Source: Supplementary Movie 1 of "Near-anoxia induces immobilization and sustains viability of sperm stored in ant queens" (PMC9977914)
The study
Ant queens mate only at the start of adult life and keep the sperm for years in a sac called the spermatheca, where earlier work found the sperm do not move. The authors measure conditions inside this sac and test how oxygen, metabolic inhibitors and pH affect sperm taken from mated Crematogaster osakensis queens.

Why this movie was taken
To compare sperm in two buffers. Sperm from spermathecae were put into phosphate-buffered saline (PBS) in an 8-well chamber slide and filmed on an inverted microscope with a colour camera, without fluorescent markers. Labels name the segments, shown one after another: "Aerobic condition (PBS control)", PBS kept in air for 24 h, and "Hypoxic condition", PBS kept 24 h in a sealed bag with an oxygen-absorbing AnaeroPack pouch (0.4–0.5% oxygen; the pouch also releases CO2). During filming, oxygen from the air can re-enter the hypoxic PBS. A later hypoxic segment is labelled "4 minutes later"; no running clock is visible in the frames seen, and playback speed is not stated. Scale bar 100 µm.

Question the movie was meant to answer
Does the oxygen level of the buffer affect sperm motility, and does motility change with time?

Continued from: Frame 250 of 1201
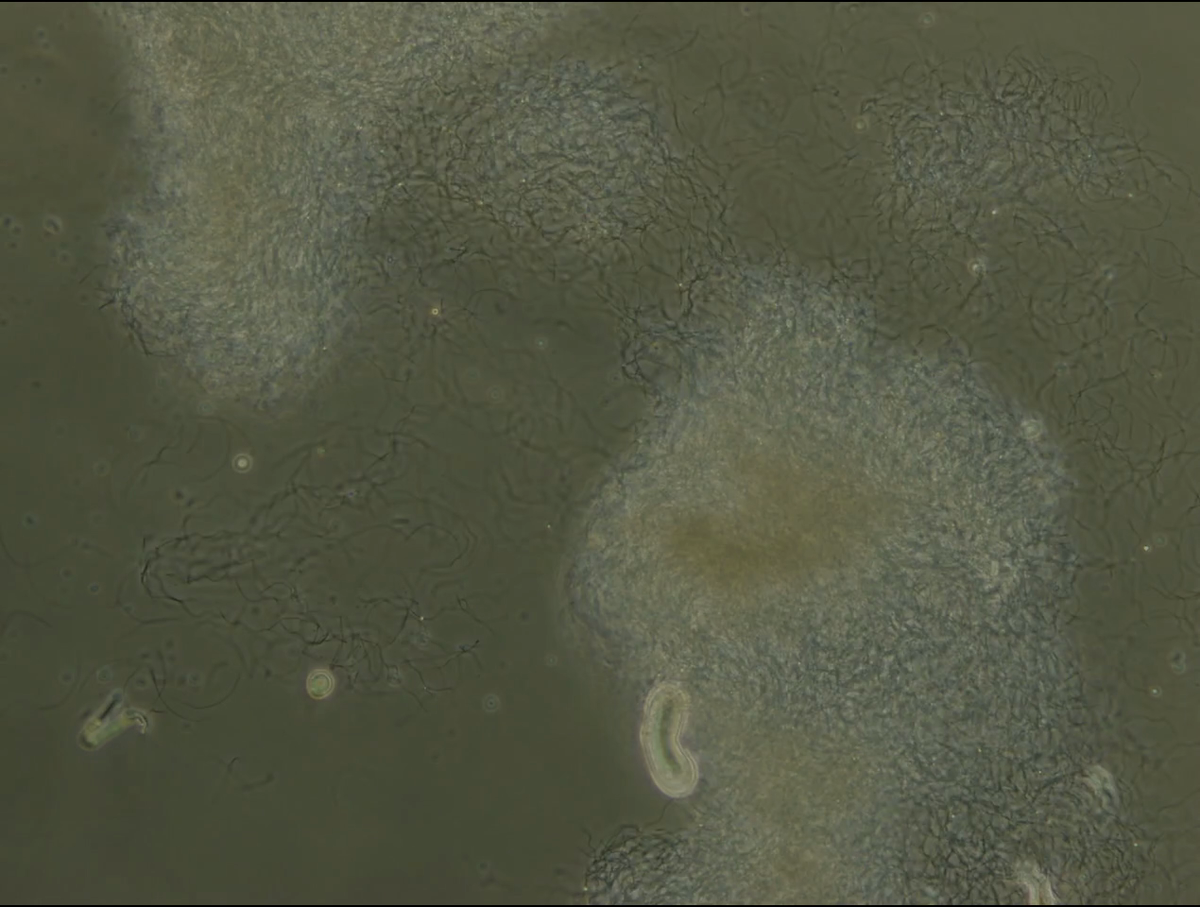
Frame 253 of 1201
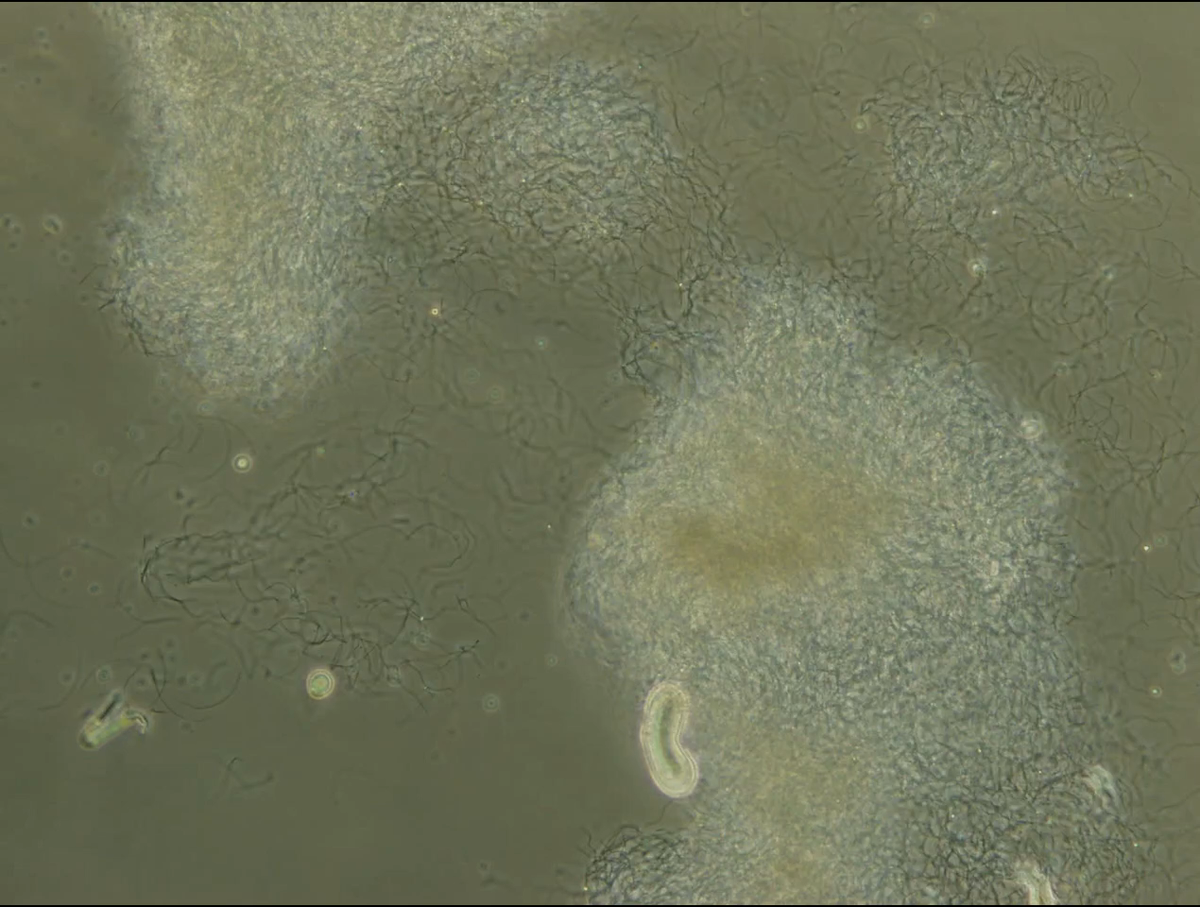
These sperm show no secure change over three frames: the masses keep their outlines, and the curved threads of the loose tangle hold their arrangement. The field is still brightening evenly, so the sharper texture of the masses reflects the fade-in and says nothing about sperm waking up.

The lone sperm below the tangle are no exception. Their flagella become easier to see but keep the same curves, like the round and kidney-shaped bodies beside them, so no cell yet gives evidence of a cycling dynein motor.

That is compatible with sperm held quiet, with slow beaters, or with cells stuck to the glass. Three frames are too few to separate these, and with no label yet visible, none of this can be tied to oxygen.

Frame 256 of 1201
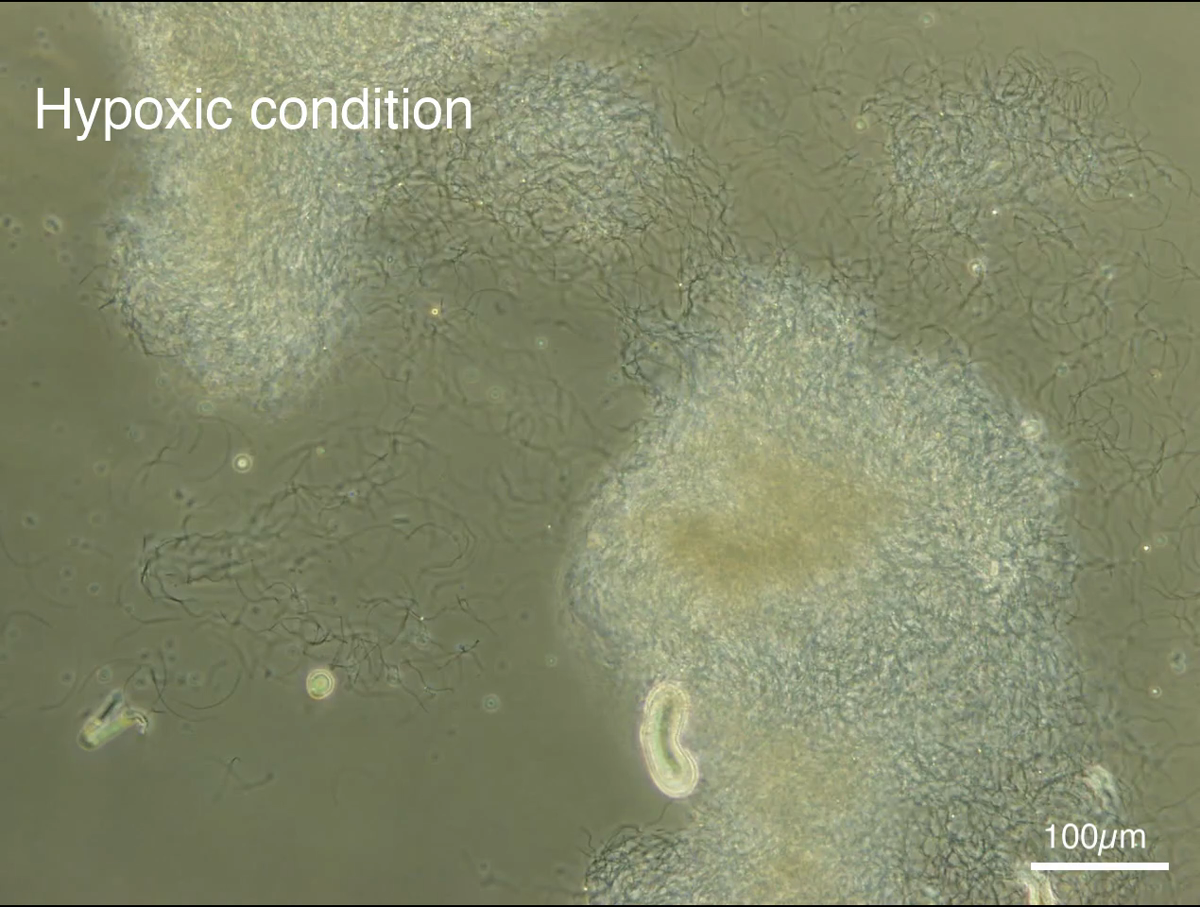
These sperm are now confirmed by the label as the hypoxic sample, so the earlier inference about their identity holds. Over three frames they show no secure change: the masses keep their outlines, the flagella projecting from the upper mass hold nearly the same curves, and the round and kidney-shaped bodies stay fixed, so flow is not moving the cells.

The lone sperm below the loose tangle also keep their curves. Nothing here shows dynein at work, which fits the expectation that low oxygen holds the motor back, whether by limiting mitochondrial ATP or through acidification by the pouch's CO2.

This support is weak. The label does not say how long these sperm have been in the buffer or exposed to air, and three frames cannot distinguish slow beating from rest.

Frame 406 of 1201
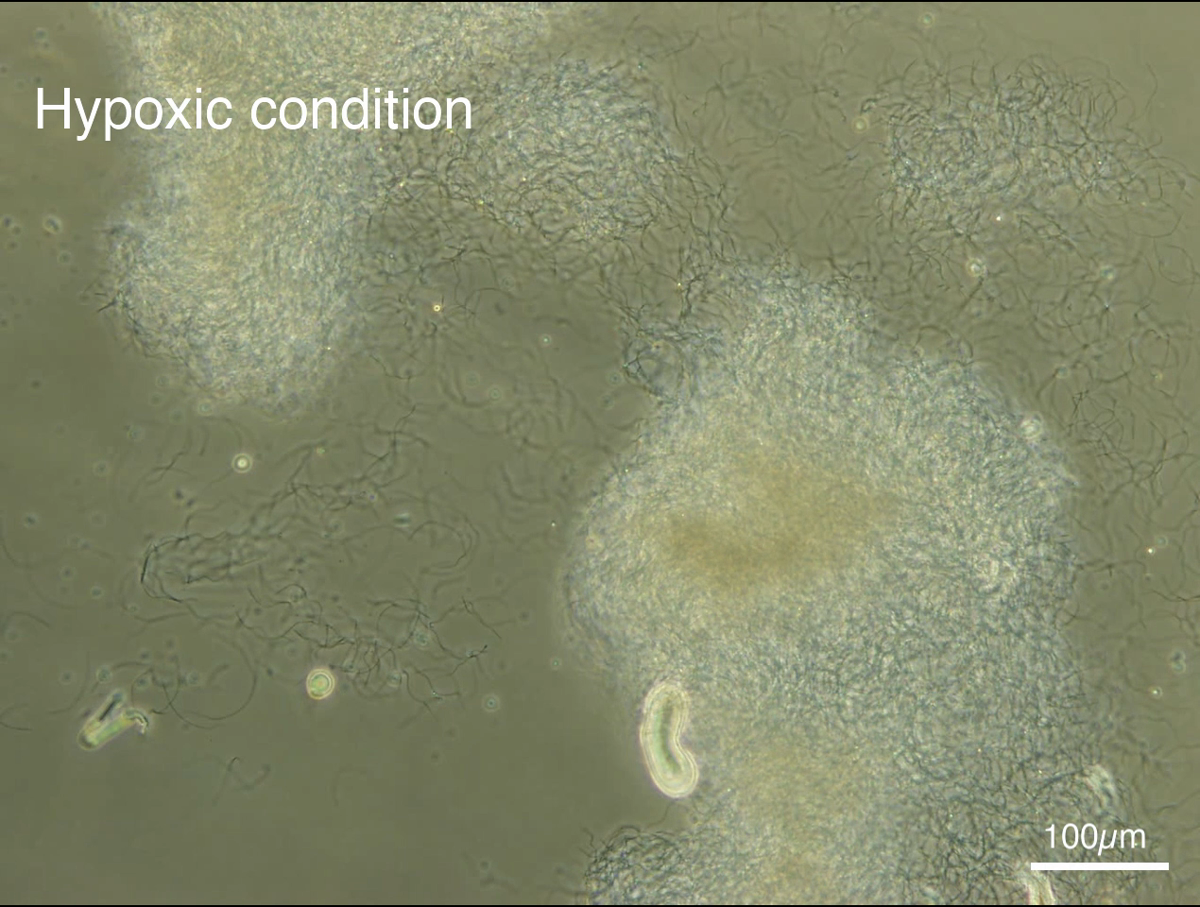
The sperm in hypoxic PBS are moving, but far more slowly than those in air. Over these 150 frames, flagella at the loose tangle's lower edge and in the small cluster beside the large mass take new curves while the round and kidney-shaped bodies hold position. Dynein is therefore probably working in at least some cells, and complete stillness can be ruled out. Others barely stir: the lone threads below the tangle keep almost the same shape throughout.

The packed sperm make the contrast clearest. The large mass's fine texture still matches its starting pattern by about 80% after 150 frames, whereas in the aerobic mass most of the match was lost over the same number of frames. The masses keep their outlines, the tangle keeps its overall loop, and the upper mass only creeps by a few micrometres. That fits weak or slow beating, perhaps limited by ATP or by CO2-driven acidification, but tighter entanglement or attachment to glass would look similar, and the playback speed is unstated. No progressive speeding-up is evident, and how much oxygen has re-entered is unknown.

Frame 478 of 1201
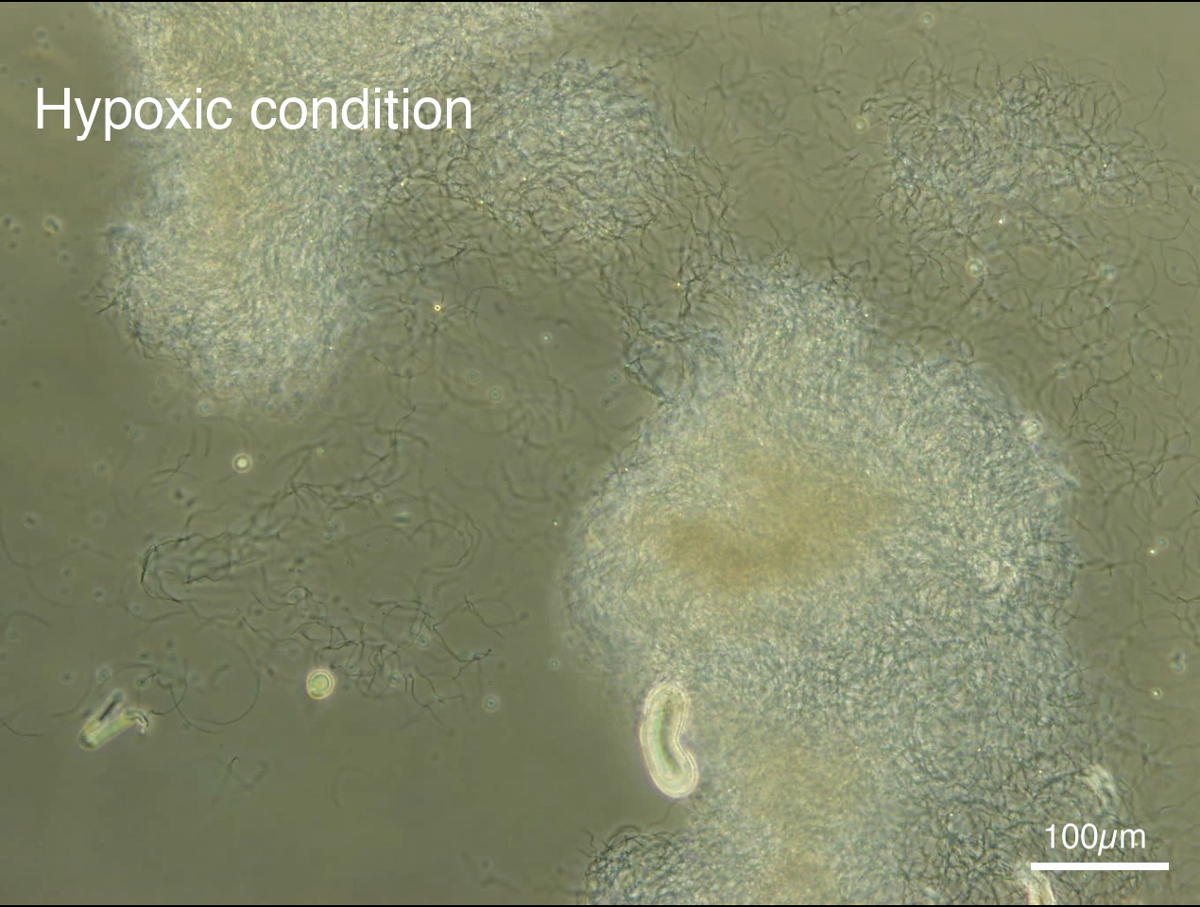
The sperm in hypoxic PBS go on bending slowly in place, with no speeding-up or stopping. Flagella at the lower edge of the loose tangle and in the small cluster beside the large mass rearrange gradually, while the round and kidney-shaped bodies stay fixed, so flow is a poor explanation and dynein is probably still cycling in these cells. The lone threads below the tangle again keep nearly the same curves.

The thinner parts of the large mass also change their fine texture, but slowly, while its outline and dense centre hold: about 98% of the pattern survives any 15 frames, against roughly 75–80% in much of the aerobic mass. Motility is therefore probably not confined to the fringe, but it is weak there too.

All this bending carries the sperm almost nowhere: the tangle keeps its loop and the upper mass creeps by only a few micrometres. Weak beating or entanglement would both fit. If re-entering oxygen is restoring motility, its effect is too slow to show over this interval.

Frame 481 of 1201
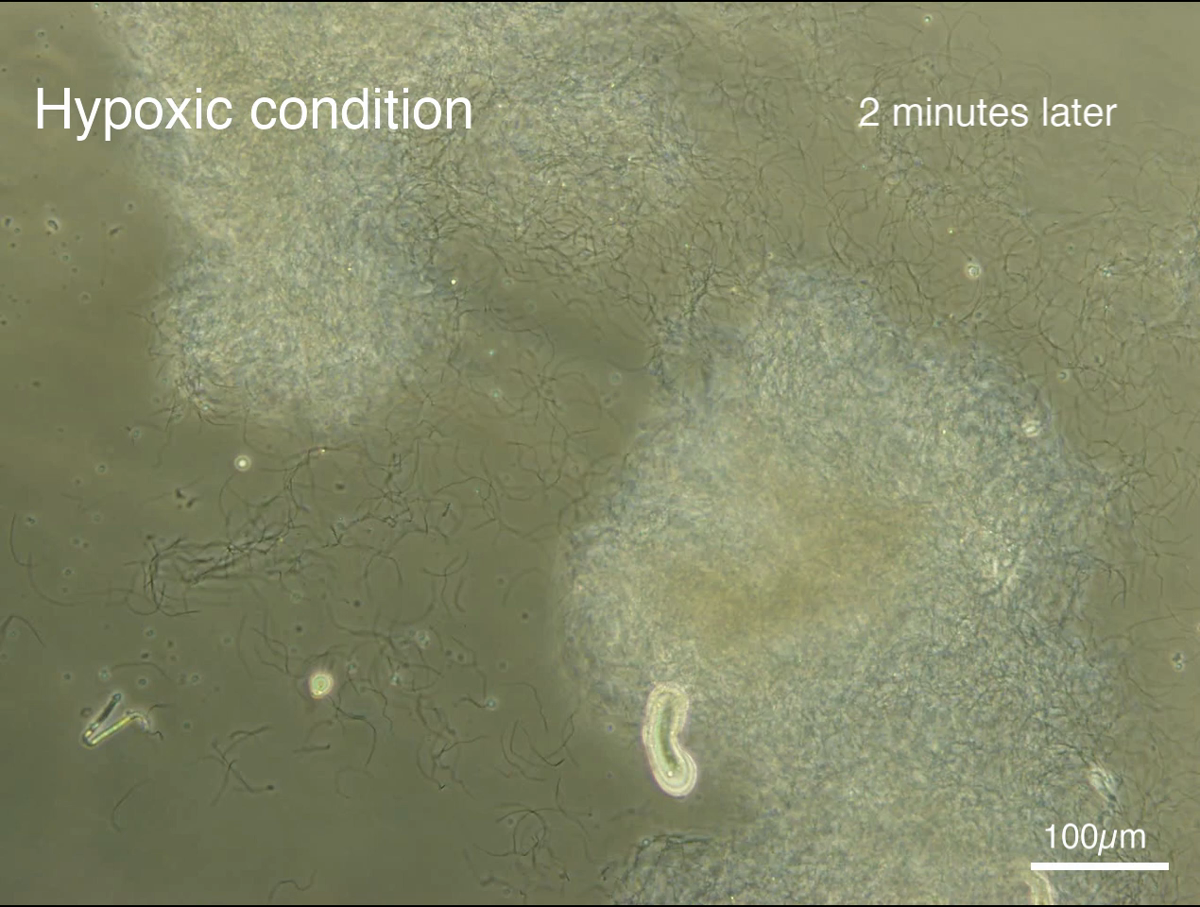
The hypoxic sperm look looser and more spread after an unfilmed gap, which the new label gives as two minutes, so the jump is not sudden motion. The loose tangle has lost its lower loop, and many separate flagella now lie in the open buffer below it, where there had been only a few threads. The patch above the large mass has thinned, the large mass's dense centre is paler, and the rounded end of the upper mass has shifted about 30 µm toward it.

The kidney-shaped body and the two nearest round bodies stay in place, so the field itself did not move. The focus did change: the crystal-like debris and the nearest round body look different, so some of the separate flagella may have been present but out of focus. Refocusing would not move the upper mass. Stronger beating as oxygen re-entered, refuelling mitochondrial ATP supply to dynein, would explain sperm working free; loss of CO2 could also raise pH and help. Flow or settling could also have redistributed loose cells.

The spread hints at rising motility, but the coming frames must show whether these flagella beat more vigorously.

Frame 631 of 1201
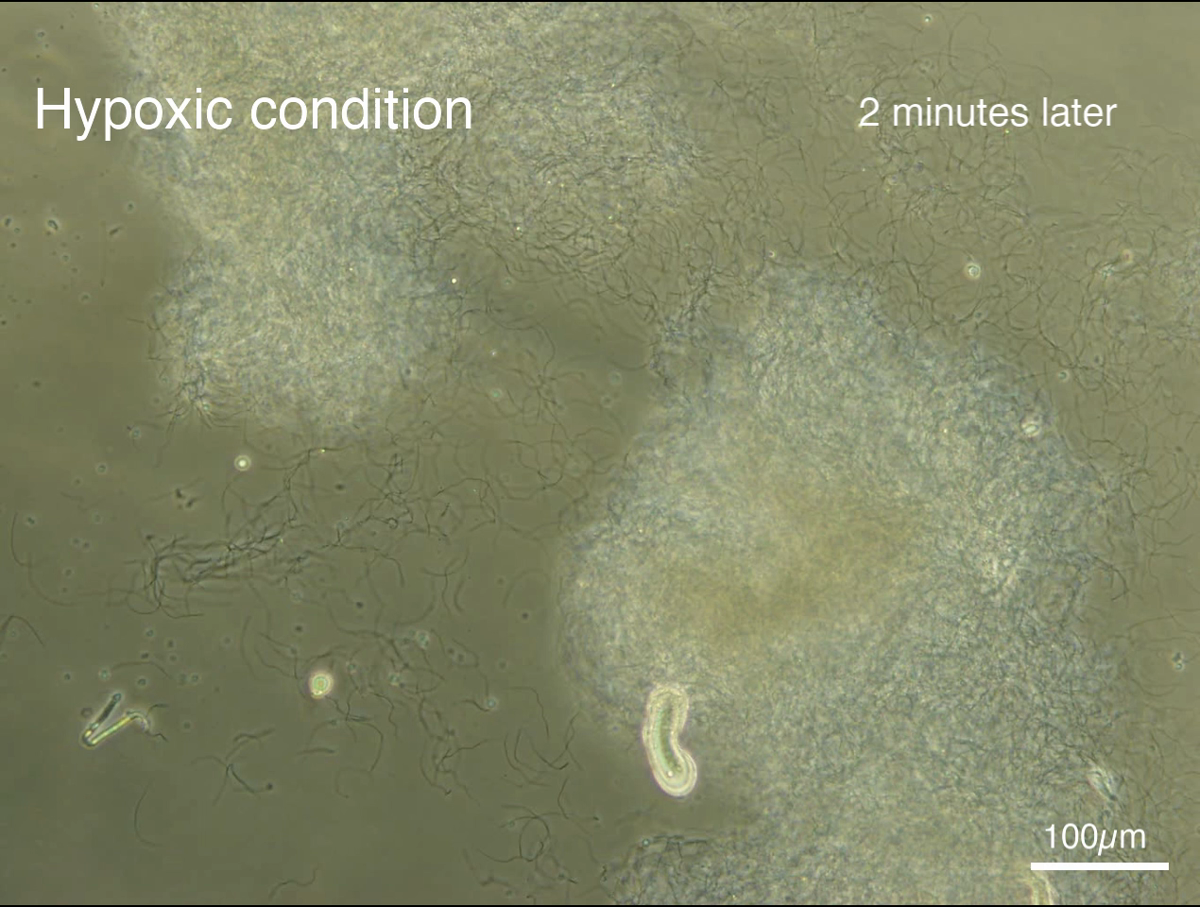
The hypoxic sperm are modestly more active inside the masses than in the first hypoxic clip. The large mass's fine texture now changes by about 5% over any 15 frames, against 2–4% before, while the kidney-shaped body beside it stays fixed, and the edge of its dense centre shifts. Many sperm there are probably bending against one another, with dynein cycling well beyond the fringe, although single cells cannot be followed in the crowd and the refocusing at the cut could account for part of so small a rise. Flagella at the lower edge of the upper mass also take new curves.

Among the separate flagella in the open buffer, many keep their places or shift by only a few micrometres, and a few, such as a lone thread near the crystal-like debris, curve differently or move farther. The remains of the tangle hardly change. This gives little support to vigorous beating as what freed these cells; settling onto the glass or refocusing looks at least as likely. Adhesion could restrain the quiet ones, or they may be resting or dead. Within this segment activity is steady, so any recovery as oxygen re-enters is not visible here.

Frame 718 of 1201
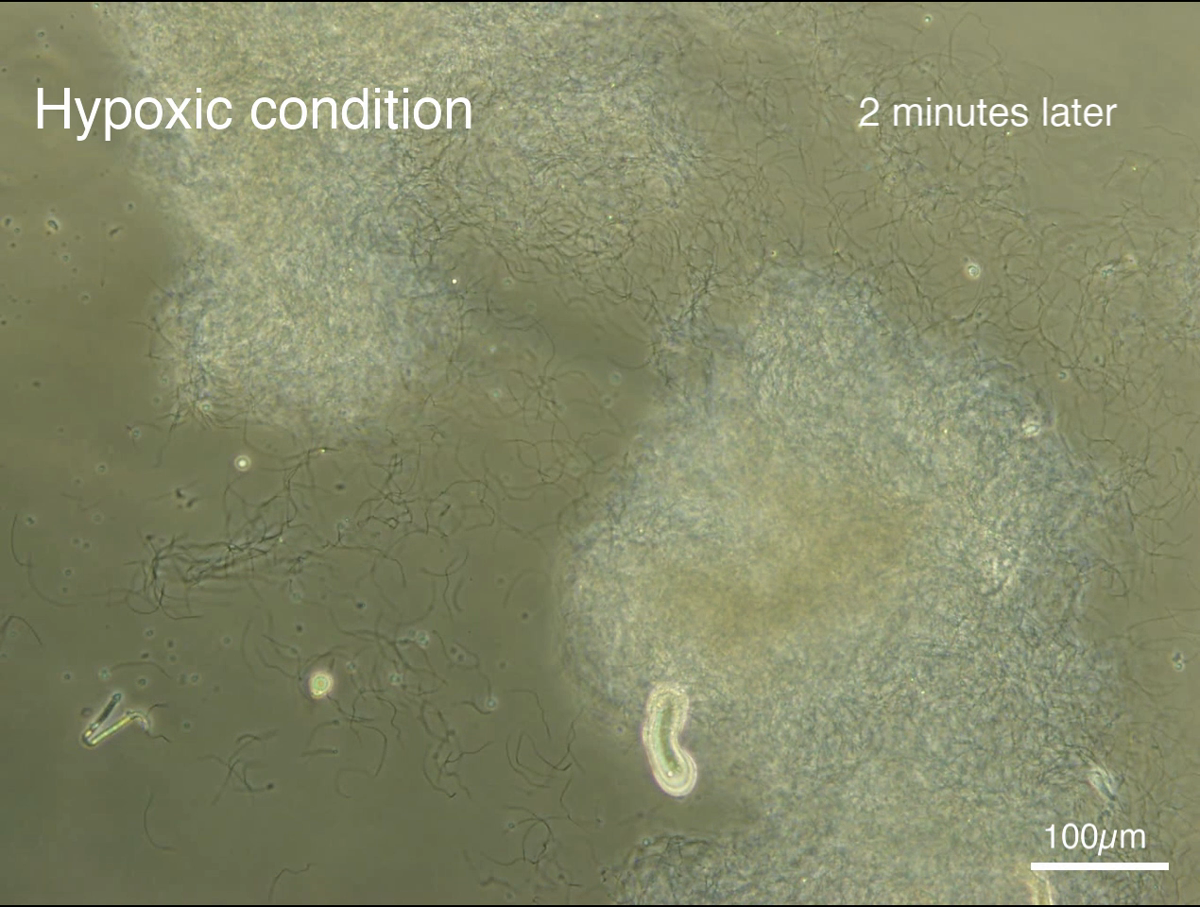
The hypoxic sperm keep up the same crowded motion without a clear gain in vigour. Across the large mass the fine texture keeps rearranging, and the lower and upper edges of its dense centre shift back and forth by several micrometres, while the kidney-shaped body beside it stays fixed. The sperm are probably bending against tangled neighbours, so dynein's work reshuffles cells locally but does not spread the mass, whose outline holds.

In the open buffer, the remains of the tangle and most separate flagella stay put. The lone thread below the crystal-like debris curves differently again, and a few flagella at the lower edge of the upper mass rearrange, so some cells outside the large mass are still active. Adhesion to glass remains a good explanation for the rest, though low ATP could also quiet them. If oxygen is still re-entering, it produces no visible acceleration over this interval.

